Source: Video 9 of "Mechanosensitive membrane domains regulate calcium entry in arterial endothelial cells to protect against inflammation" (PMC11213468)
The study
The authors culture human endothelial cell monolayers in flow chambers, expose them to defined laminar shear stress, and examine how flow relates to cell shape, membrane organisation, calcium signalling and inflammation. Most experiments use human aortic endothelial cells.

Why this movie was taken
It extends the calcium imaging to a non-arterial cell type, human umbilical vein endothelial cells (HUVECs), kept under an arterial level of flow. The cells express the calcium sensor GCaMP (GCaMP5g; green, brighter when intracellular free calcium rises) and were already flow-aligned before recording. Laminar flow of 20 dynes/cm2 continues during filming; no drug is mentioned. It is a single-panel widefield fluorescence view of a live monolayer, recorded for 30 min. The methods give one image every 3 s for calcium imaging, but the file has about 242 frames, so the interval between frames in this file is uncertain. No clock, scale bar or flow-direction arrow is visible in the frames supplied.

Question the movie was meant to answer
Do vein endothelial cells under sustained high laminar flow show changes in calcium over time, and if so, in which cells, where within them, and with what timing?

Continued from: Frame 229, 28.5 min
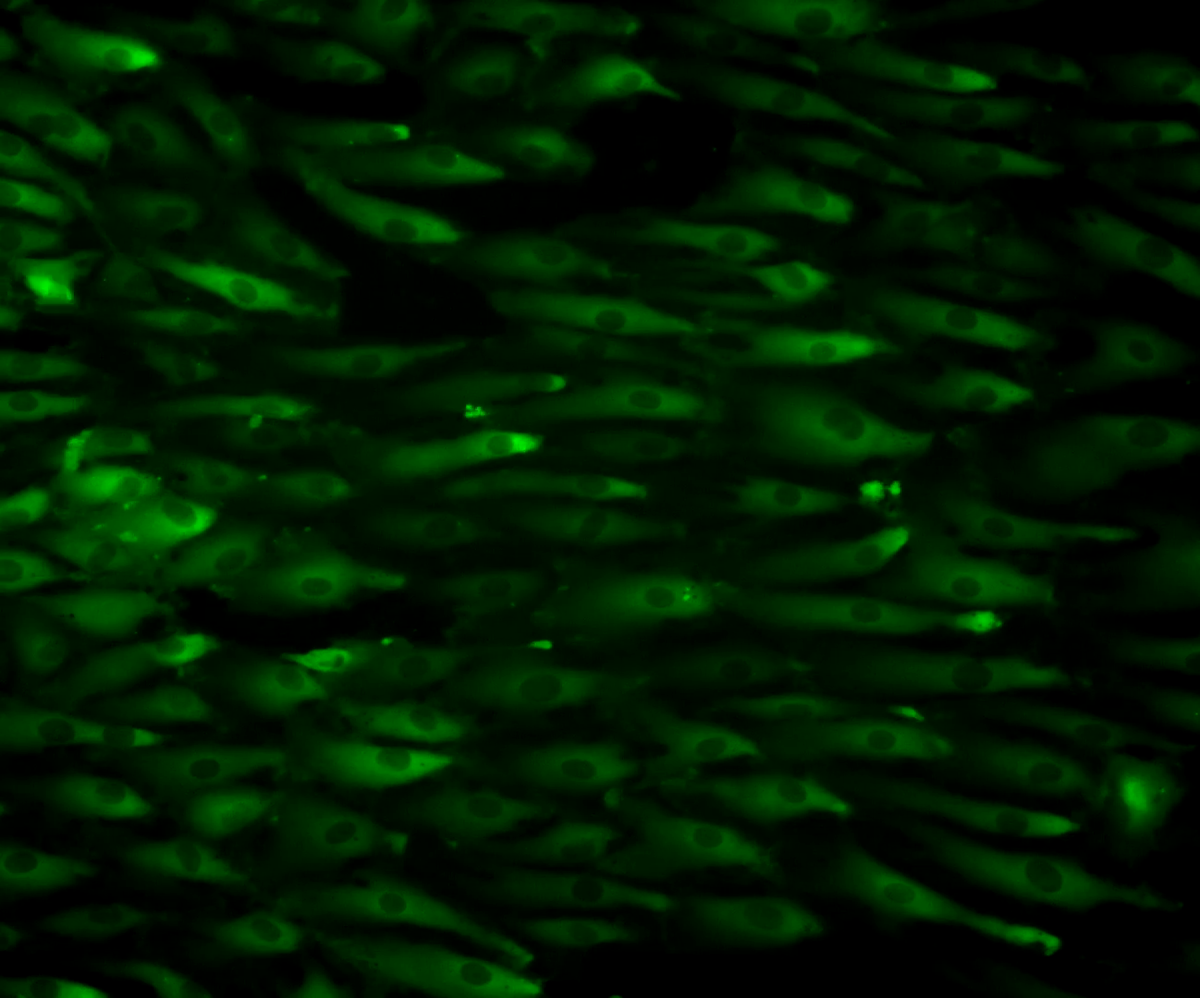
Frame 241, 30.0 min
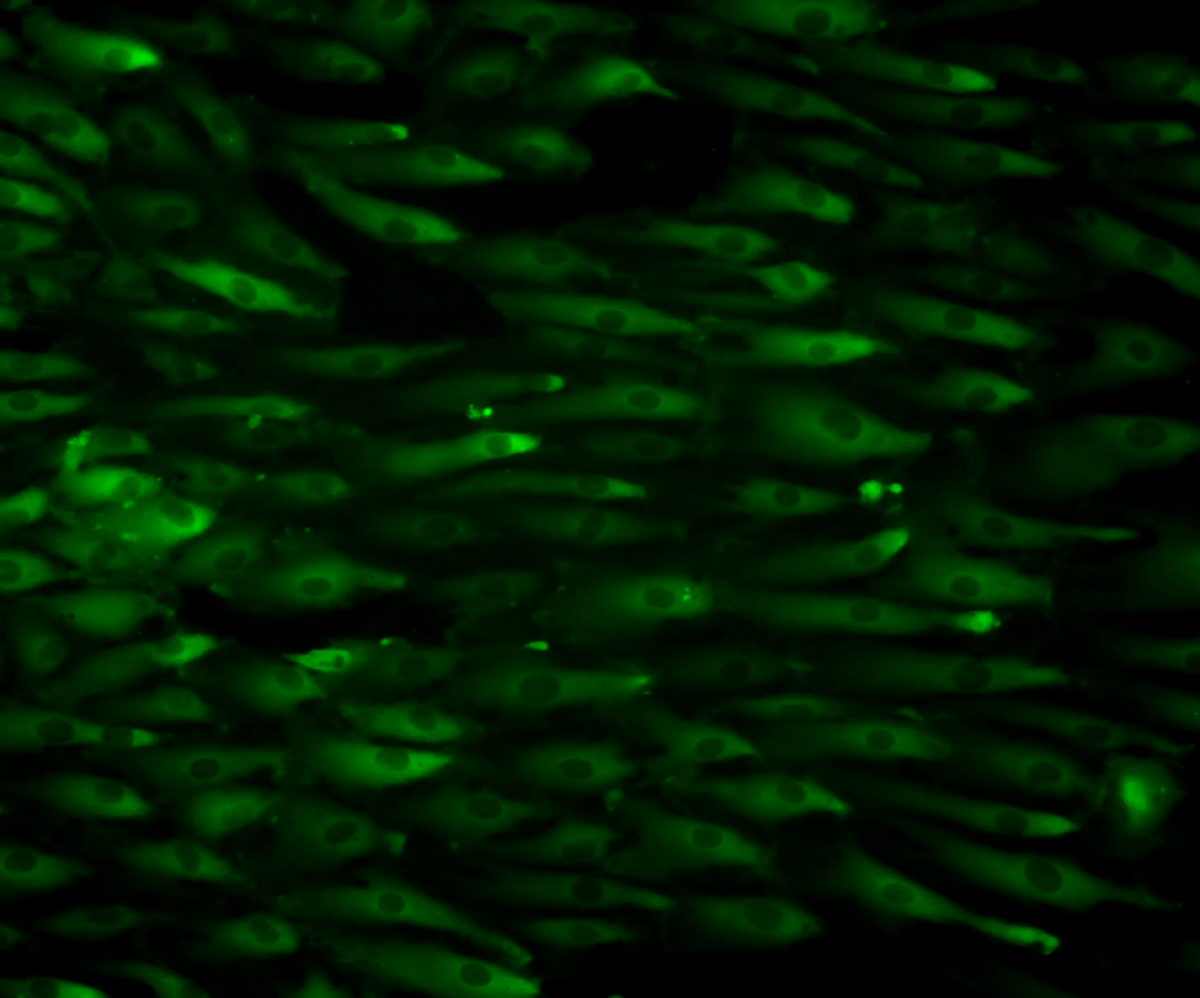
The branched vein cell has already cleared its calcium: its GCaMP signal is near rest by 28.8 min, one 15 s step after it was intense. It stays dim in place, and adjacent cells do not respond, so this was another reversible, self-contained transient, probably ended by ER reuptake and plasma-membrane extrusion once release or entry stopped. The narrow end that lit at 28.5 min fades just as quickly.

Local signalling then continues at scattered sites. The tip that has fired throughout the recording does so again at 29.0 min. A distant cell's tip brightens at 29.5 min and is dim by 29.8 min. By 30.0 min another cell's tail has brightened at the end facing the shared direction, with its body still near rest; that tail also lit at 0.3 min, so the same site is active at both ends of the movie. Its clearance falls beyond the recording.

Adapted vein cells therefore keep signalling under steady flow, mainly at one end and occasionally cell-wide, without visible synchrony. The movie cannot show whether flow drives these events, because there is no static control or known flow direction here.

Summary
These vein endothelial cells stay elongated on a shared axis throughout. Under unchanging flow, they raise calcium mostly in brief, local events at one end of single cells, from 0.0 min to the last image. About 165 events at roughly 60 sites exceed a fixed threshold; four in five appear in only one of the distinct images, which are about 15 s apart because each is shown twice. Sites fire again: one tip about 15 times, every 1–3.5 min. Some cells go further. A small branched cell fires through its body at 0.5, 5.3, 9.2, 11.0, 13.5 and 28.5 min, with weaker rises between, and others do so once or a few times (4.5, 7.2, 8.5, 8.8, 9.5 and 25.0 min). At 2.0–2.5 min calcium spreads from a tip into the body; at 4.3–4.5 min it starts at a corner and stops partway. Such behaviour fits channel entry or small releases at the ends, occasional regenerative IP3-receptor release from the ER, and removal by pumps, but the movie tests none of these. Nearby cells light together no more often than chance predicts. Separately, a fragment blebbed from about 17.9 min and flared at 20.3 min.

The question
Yes: adapted vein cells show changing calcium under sustained laminar flow, clearly and repeatedly. Activity is scattered and unsynchronised, concentrated in a few repeatedly active cells. Where the nucleus is clear, the local signal almost always lies at the end facing one shared direction. Most events last under 30 s. They become somewhat fewer, about 98 in the first half and 67 in the second, even after allowing for fading sensor, though faint late events may be missed. Flow direction is not marked. The study's companion captions analyse the downstream end of arterial cells, and in other work drag pushes HUVEC nuclei downstream [PMC3798183]; here nuclei lie toward the active end, so that end is probably downstream. Dependence on flow is untested here, but one arterial cell in a companion movie lost its downstream-end events when flow stopped and regained them, more weakly, when flow returned.

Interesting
1. In many cells the nucleus lies nearer the end that signals, with a broad, thin body trailing the other way. Calcium sites and organelle position may share one polarity axis, as caveolin-1 can concentrate at part of the cell edge and ATP release in caveola-rich regions starts calcium waves [PMC6297820]. The asymmetry is clear, the link only moderately so. Co-image the Golgi, caveolin-1 and GCaMP, then reverse the flow.

2. The most active whole-cell responder is small and branched, and another borders the gap (partial at 4.3 min, full at 8.8 min). The branched cell's signal is slightly raised 15 s before several peaks (11.0, 12.5 and 16.8 min). Weak alignment or reduced contact might lower the threshold for store release. Confidence is low, with so few cells. Score shape and gap contact against event rate at faster imaging, and block IP3 receptors.

3. A bead beside the large gap moved toward it while apparently tethered by a thread, flared for one image at 16.5 min, then nearly stopped. Calcium might accompany process retraction. Confidence is low to moderate: the flare is probably calcium, but its link to stopping rests on one event. Use a ratiometric sensor with a membrane marker, and inhibit myosin.

